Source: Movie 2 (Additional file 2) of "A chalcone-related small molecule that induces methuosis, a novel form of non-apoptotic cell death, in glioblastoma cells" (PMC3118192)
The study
The authors look for drug-like small molecules that act on cultured human glioblastoma cells. They apply MIPP, an indole- and pyridine-containing compound resembling chalcones (natural flavonoid precursors), and examine cell morphology, membrane trafficking and viability.

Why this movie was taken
It follows living U251 human glioblastoma cells during a later window of exposure to 10 µM MIPP, from 95 to 160 min after the compound was added; a companion movie covers 13 to 80 min. Single panel, phase contrast, no fluorescent marker. Vacuoles in the cytoplasm look bright (phase-lucent). Cells were kept at 37°C and 5% CO2 in medium with 10% serum. Images were taken every 30 s; the file repeats frames, with about 120 distinct images among 900. No clock or scale bar is visible in the frames seen, and no untreated cells are shown for comparison.

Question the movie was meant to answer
What do the cell edges and the cytoplasmic vacuoles do during this period of exposure to MIPP?

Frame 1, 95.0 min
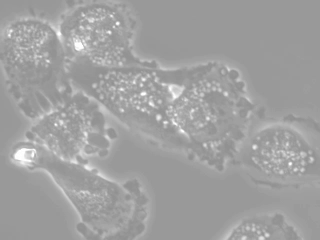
U251 glioblastoma cells are adherent tumour cells whose actin-rich margins push out lamellipodia and ruffles. In many tumour cells, ruffles that fold back on themselves trap medium in macropinosomes; these normally mature through early to late endosomes, then recycle membrane or fuse with lysosomes, so fluid compartments stay small and transient. MIPP tests how that balance of uptake, fusion and clearance can be disturbed, and this movie asks whether edge activity and vacuole behaviour are connected.

At 95 min into exposure, the cells already hold a large vacuole load. Most have dozens of round, phase-lucent vacuoles crowding the central cytoplasm, their low density suggesting fluid contents. In the elongated central cell they range from fine granules to distinctly larger spheres, some at the edge of the cluster, while the tapered cell below carries mostly fine vesicles, so the population is not uniform. The cells remain largely spread, and several margins bear phase-dark lobes and folds that could be ruffles or blebs; their movement should help distinguish these.

Macropinosomes or swollen endosomes are probable sources, but phase contrast cannot exclude lysosomes or autophagic compartments. Without untreated cells, I cannot say how much of this MIPP caused.

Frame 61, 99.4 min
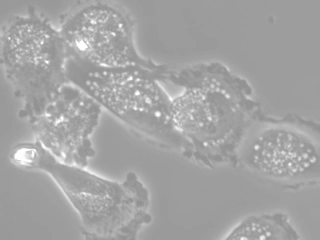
The cell edges remodel within a minute, while most vacuoles barely change over more than four. In the small cell beside the elongated one, smooth, rounded, vacuole-free lobes bulge from the free margin, change shape or disappear within about half a minute, and re-form elsewhere; by 99.4 min the large lobes facing the open space are gone and others sit at its two ends. That shape and speed favour blebs, in which cytosol pushes membrane off the cortex until actomyosin rebuilds and pulls it back. The flatter, scalloped margin of the cell to the right looks more like ruffling, so both behaviours may coexist.

In the elongated cell, the largest vacuoles shift slightly but persist, with no clear fusion, collapse or inward passage of a new vacuole from an edge, so its active neighbours are not matched by visible uptake here. One vacuole at the rim of the oval cell's cluster appears as a crescent or ring whose dark gap changes side between images. A particle loose in a fluid lumen would do this, which supports fluid contents, though a small vesicle moving over the vacuole is possible. The vacuoles are outliving individual protrusions, consistent with slow clearance, though this interval is too short to establish a block.

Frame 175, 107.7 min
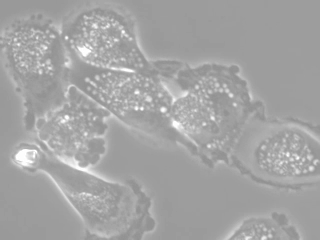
Edge activity and vacuole load are poorly matched from cell to cell. The small cell keeps blebbing without settling: clusters of smooth lobes swell at one corner, appear along the free margin by about 105 min, then give way to a new cluster, all within a couple of minutes. Its vesicles stay out of the lobes, as expected if cytosol outruns the organelle-bearing cytoplasm. The elongated cell, by contrast, has a smooth, quiet lower border yet a heavy vacuole load, and its largest vacuole near the tapering end persists. The tapered cell has a vigorously remodelling front but still mostly fine vesicles. The oval cell's thin lamella has gained a more continuous, ruffle-like dark rim, with no vacuole seen entering from it.

In the right-hand cell, one small vacuole is on the move. It skirts the dark, vacuole-poor region, probably the nucleus, toward the end of an arc of larger vacuoles, closing from about three to two vacuole-widths between centres and becoming brighter. Transport along microtubules would explain this path, but is a guess, and the vacuole's birth at an edge was not seen.

So current edge motion does not predict vacuole size. Retention or fusion of earlier compartments probably matters more, though uptake before this movie could still have supplied them.

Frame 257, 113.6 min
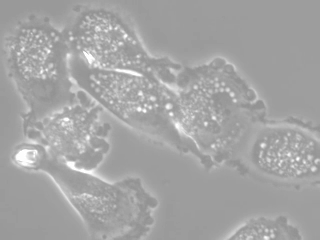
Blebbing is not confined to the small cell. The cell to the right of the elongated one now raises rounded lobes along its outer margin: a few by about 109 min, a row near 111.6 min, larger ones a minute later, then a partly merged rim with domes at 113.6 min. I earlier read this margin as mostly ruffling; it now looks at least partly blebbing, so cortex and membrane are probably separating repeatedly here too. The small cell keeps replacing its lobes within about a minute, with no net advance. Along the oval cell's lower lamella, the ruffle-like rim breaks into faint remnants, so that protrusion was transient as well.

The vacuoles remain on a slower clock, but they are not static. In the right-hand cell, the small travelling vacuole lines up behind the end of the arc around the darker, vacuole-poor region and closes further by 113.6 min, leaving only a narrow gap. That places two compartments within reach of fusion, though they are still separate here. The elongated cell keeps its largest vacuole near the tapering end. One vacuole in the oval cell looks larger, but fusion is not resolved and a focus shift could explain it. Membrane turnover at the edges still leaves the internal load largely unchanged.

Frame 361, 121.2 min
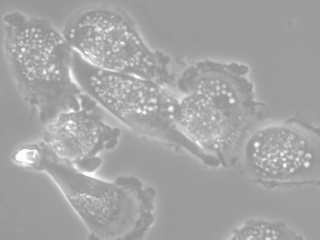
Two vacuoles fuse in the right-hand cell. The small vacuole that had travelled to the end of the arc touches the last arc vacuole at 114.2 min, and one rounder, brighter vacuole replaces both by 114.6 min. It is about a tenth wider than the larger parent, roughly what adding their volumes predicts, and stays so, while its neighbours do not change; that argues against focus. Fusion between like compartments, with their membrane and fluid retained, is one way a fixed supply of macropinosomes or endosomes can become larger vacuoles. The oval cell's large vacuole also persists as its body shifts toward the right-hand cell, so its larger size was not a momentary focus effect, though no fusion is seen there. The elongated cell keeps its largest vacuole and nearby row.

The right-hand cell's edge meanwhile sits between blebbing and ruffling. Its separate domes give way by about 117 min to a nearly continuous, scalloped rim beyond a vacuole-poor lamella, with rounded lobes still present at 121.2 min. Actin probably reassembles beneath bulging membrane, making folds instead of isolated blebs. The tapered cell keeps a similar lobed front, the upper-left cell grows a dark, lobed protrusion at its outer corner from about 119 min, and the small cell continues to swap lobes. No vacuole visibly enters from a rim.

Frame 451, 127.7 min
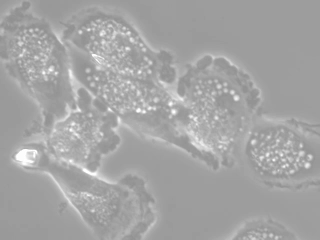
The upper cell and the elongated cell are closing together, probably with one margin sliding over the other. The bright border between them thins from about 122 min and is gone by 124.5 min, the upper cell's vacuole-rich body shifts toward its neighbour, and their vacuole fields almost meet, though a thin dark cleft still separates them toward the tail. Phase contrast cannot exclude cell fusion, but overlap or flattening of the contact would erase the bright edge without mixing cytoplasm, and the surviving cleft favours this. The upper cell also develops rounded lobes at its end facing the right-hand cell.

The small cell's blebs reach a new extreme: at 125.5 min they form one broad, vacuole-free bulge against the elongated cell, which shrinks within about a minute and is replaced by separate lobes. Larger smooth domes return to the right-hand cell, so its scalloped rim was only a phase.

Through this crowding, the elongated cell's largest vacuole persists, and the enlarged vacuole at the end of the right-hand cell's arc keeps its size, with no further fusion or uptake resolved.

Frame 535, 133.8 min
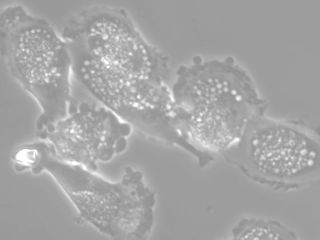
The small cell completes a clear bleb cycle. Its free margin carries several lobes from 127.7 to 130.8 min, flattens to a thin, nearly smooth rim by 132.8 min, then raises a new row of rounded lobes a minute later. The cortex has probably rebuilt and pulled the membrane in before failing again, so blebbing here remains reversible.

A thin dark cleft marks the contact between the upper and elongated cells until about 132 min; by 133.8 min it is lost and their vacuole fields form almost one mass. Tight overlap remains likelier than fusion, since exchange of contents is not shown. The upper cell's lobes facing the right-hand cell shrink to faint remnants.

The right-hand cell withdraws its lower margin, which becomes rounded and bright-edged, leaving the elongated cell's narrow tail exposed. Its outer domes give way to a scalloped rim with small round blebs. In the tapered cell, phase-bright folds cross the lamella behind the lobed front from about 131.6 min. They may be dorsal ruffles, a possible route of fluid uptake, but no new vacuole is seen to form from them.

The right-hand cell's vacuole arc and the elongated cell's cluster near the tail survive all this remodelling, again without resolved uptake or clearance.

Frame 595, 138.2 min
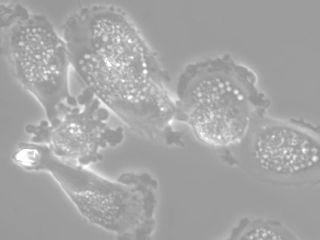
The elongated cell loses its narrow tail. The forked tip remains extended to 136.0 min, thins by 136.7 min and is gone by 138.2 min, leaving a dark, spiky tuft close to the body. Adhesions at the tip probably released, letting actomyosin tension draw the tail in. The same cell's lower border flattens into a thin, vacuole-free lamella, so it can still spread locally.

The small cell's blebbing becomes finer and more widespread. Broad lobes give way by 136 min to clusters of small blebs, which project on narrow bases around much of the body by 138.2 min, while open space reappears beside the elongated cell. Many small cortical failures now seem likelier than a few large ones, but death cannot be inferred. The right-hand cell keeps its rounded lower margin and folded outer rim.

Its vacuole arc persists. The elongated cell's bright cluster near the tail becomes sparser and lies farther inward; retraction or defocus could explain this, so it does not demonstrate clearance.

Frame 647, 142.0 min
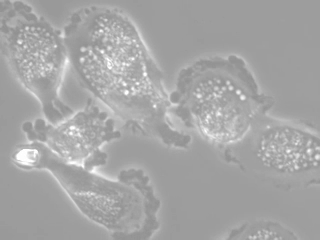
One of the right-hand cell's larger vacuoles disappears. It sits in the row just outside the arc, keeps its size to 140.8 min and is absent by 141.4 min, while the vacuoles around it stay sharp. A dimmer neighbour shifts toward the vacated place and brightens a little, but gains far less signal than was lost. The vacuole may have emptied at the cell surface, collapsed, or fused with a compartment outside the focal plane. Individual vacuoles are therefore not always kept, although the arc itself persists.

The elongated cell sends out a new protrusion from the end where its tail was lost. The dark, spiky tuft left at 138.2 min lengthens through 140 to 141 min and becomes a broad, lobed process by 142.0 min, so the cell probably rebuilt actin or blebbed there instead of staying contracted. The upper-left cell's lower tip also reorganises, splitting into blunt, vacuole-free prongs that reach the small cell by about 141 min.

The small cell's fine blebs merge into a broad grape-like cluster on its free side around 140 to 141 min, then shrink to scattered lobes by 142.0 min. The right-hand cell likewise goes from a row of domes at 138.8 min to a folded rim within a minute or two. The tapered cell keeps fine vesicles behind its lobed front.

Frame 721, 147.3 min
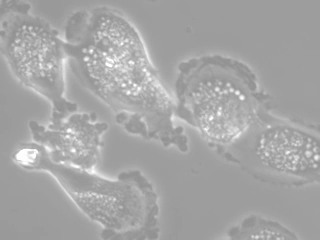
The elongated cell keeps rebuilding the end where it lost its tail. A spiky patch on its lower border rounds up by 143.8 min, broadens into a flat, pointed pad by about 146 min, then gains a rounded lobe. Pointed projections followed by a rounded lobe suggest actin-driven spreading and blebbing share this margin. In the lobed process beside it, a phase-lucent ring forms at about 144 min, is largest near 145.2 min and is gone by 146.3 min without moving inward. It could be a ruffle cup that opened again, or a domed bleb with a bright centre; either way it does not add a vacuole.

The small cell goes through another bleb cycle: its free side is largely smooth at 143.8 min, carries broad lobes by 144.7 min and a row of domes at 145.5 min, flattens, and has new lobes by 147.3 min. The upper cell is slower, its lobed margin beside the upper-left cell becoming one broad, vacuole-free dome over several minutes, perhaps a large bleb or folded lamella. The oval cell's faint, ruffle-like lower rim returns.

The right-hand cell keeps its arc, but a large vacuole on the inner side of its cluster vanishes between 144.1 and 144.7 min, as a smaller neighbour brightens. Emptying, collapse, or fusion partly out of focus could explain this. Turnover of single vacuoles therefore continues within a load that is otherwise retained.

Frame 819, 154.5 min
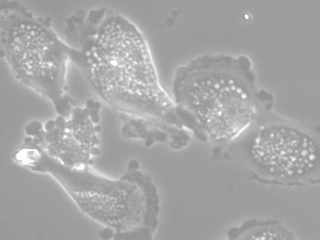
The joined upper and elongated cells draw their vacuole-rich mass into a tighter, tapered shape while vacuole-free processes stay outside it. A bright edge sharpens along the lower border by 153 to 154.5 min, suggesting the body is thickening, and a taut, dark process still tethers the mass to the upper-left cell across an open gap; actomyosin tension would explain both. The lobed process below remains spread, and a dark process beside the right-hand cell lengthens. Their smooth shared outline still does not distinguish tight overlap from fusion. The upper cell's broad dome breaks into irregular folds and lobes by about 151 min, so it too was transient.

The small cell keeps exchanging lobes, with clusters growing toward the tapered cell's rear by 149.7 min and fresh blebs around most of its free margin by 154.5 min. The oval cell's lower rim strengthens into a thin, ruffle-like line.

Phase-lucent rings appear in the lobed process at 148.5, 152.9 and 154.5 min, and a lucent patch in the tapered cell's front near 153 min. The earlier ones last only an image or two and none moves inward, so macropinosome formation is possible but not shown. The right-hand cell keeps its vacuole arc and the oval cell its large vacuoles.

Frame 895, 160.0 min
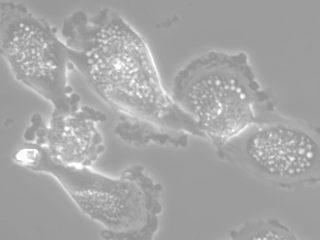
The joined upper and elongated cells rebuild a tail. The dark process beside the right-hand cell merges with their tapering body from about 157 min, forming a smooth, vacuole-free extension along that cell's lower margin by 160.0 min; probably renewed adhesion and tension shape it. The lobed process below thins to a ragged strip.

The small cell completes another bleb cycle: its free side is nearly smooth by 157.2 min, then domes return and a cluster swells and shrinks again by 160.0 min. The right-hand cell's rim breaks into beads and round lobes, while the oval cell's lower rim fades.

Phase-lucent rings keep flickering in the lobed margins: one beside the small cell at 156.1 min that is gone half a minute later, a lucent patch in the tapered cell's front at 159.4 min, and a ring there at 160.0 min. A folding ruffle could be closing into a macropinosome, but rounded blebs can also show bright centres, and none of these is followed inward before the movie ends.

The right-hand cell's arc, with its enlarged end vacuole, and the oval cell's large vacuoles persist to the end. Over 65 min, then, edges renew within minutes while most of the vacuole load is retained, despite one fusion and two abrupt losses. This is consistent with impaired clearance, though without controls MIPP's role remains unproven.

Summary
U251 cells balance membrane uptake at actin-rich edges against recycling and lysosomal clearance inside. Here the two sides run on different clocks. By 95 min in MIPP, most cells already hold many phase-lucent vacuoles, and these loads largely persist to 160 min. The small cell's lobes change greatly within half a minute, whereas the right-hand cell's vacuole pattern is still recognisable after four. The small cell repeatedly raises and withdraws vacuole-free lobes, flattening almost completely near 132.8, 143.8 and 157.2 min, as expected if cortex detaches from membrane and actomyosin then rebuilds. The right-hand cell alternates between separate domes and a scalloped, ruffle-like rim.

Whole-cell shape changes too. The upper and elongated cells lose their visible border between about 122 and 134 min. The elongated cell's tail retracts by 138.2 min, new protrusions grow there by 142 min, and a vacuole-free tail forms again by 160 min. The cells therefore still adhere, contract and protrude while heavily vacuolated. The vacuoles are probably swollen endosomal compartments: in other work, MIPP-induced vacuoles gain Rab7 and LAMP1 but overlap little with lysosomal or autophagosomal markers (PMC4329815). Phase contrast cannot identify them here.

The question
The edges bleb, ruffle and retract repeatedly, while vacuoles remain abundant and only occasionally change. Edge turnover is clear at 95.0, 113.6, 133.8, 142.0 and 160.0 min, supported by the bleb cycles between them. Vacuole retention is clearest in the right-hand cell's arc and the oval cell's large vacuoles. One fusion is resolved: a small vacuole moves toward the arc of the right-hand cell, joins its last member between 114.2 and 114.6 min, and leaves a lasting vacuole about a tenth wider. Two other large vacuoles of that cell vanish abruptly, near 141 and 144.5 min. I saw no vacuole followed inward from an edge; phase-lucent rings in lobed margins after 144 min are brief, and those late in the movie cannot be followed. That fits reports that macropinosomes enter MIPP-treated cells mainly between 13 and 80 min, coalesce, and then enter more slowly (PMC4329815). The companion movie shows fine-grained cells becoming heavily vacuolated over that earlier window, but it is also treated. Vacuole origin and MIPP's causal role remain untested here without markers or controls.

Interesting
1. The tapered cell keeps fine vesicles despite a vigorously remodelling front, whereas its neighbours hold large vacuoles. Edge activity may not set vacuole size; cell-cycle stage or endosomal state might. The difference is clear, its cause unknown. Fluid-phase dextran with Rab5, Rab7 and LAMP1 markers, tracked cell by cell, would test this.

2. The upper and elongated cells come to share one smooth outline and vacuole mass, though a thin cleft marks their contact until about 132 min. They probably overlap tightly, but fusion would create a binucleate cell. Confidence in the lost border is high, in its meaning low. Differently labelled cytoplasms, a membrane dye and nuclear imaging would separate these.

3. The right-hand cell's margin alternates between domes and folded rims. Actin may reassemble beneath blebs and turn them into ruffle-like folds, perhaps reflecting shifting contractility and Rac activity. I am moderately confident of the alternation, less of the mechanism. LifeAct with a membrane marker, plus myosin II or Rac inhibition and untreated controls, would test it.

4. Two large vacuoles disappear within about half a minute while their neighbours stay sharp. They may empty outside the cell, collapse, or fuse with vacuoles out of focus. The losses are clear, their route is not. A preloaded fluid tracer imaged in three dimensions would show whether the contents leave.

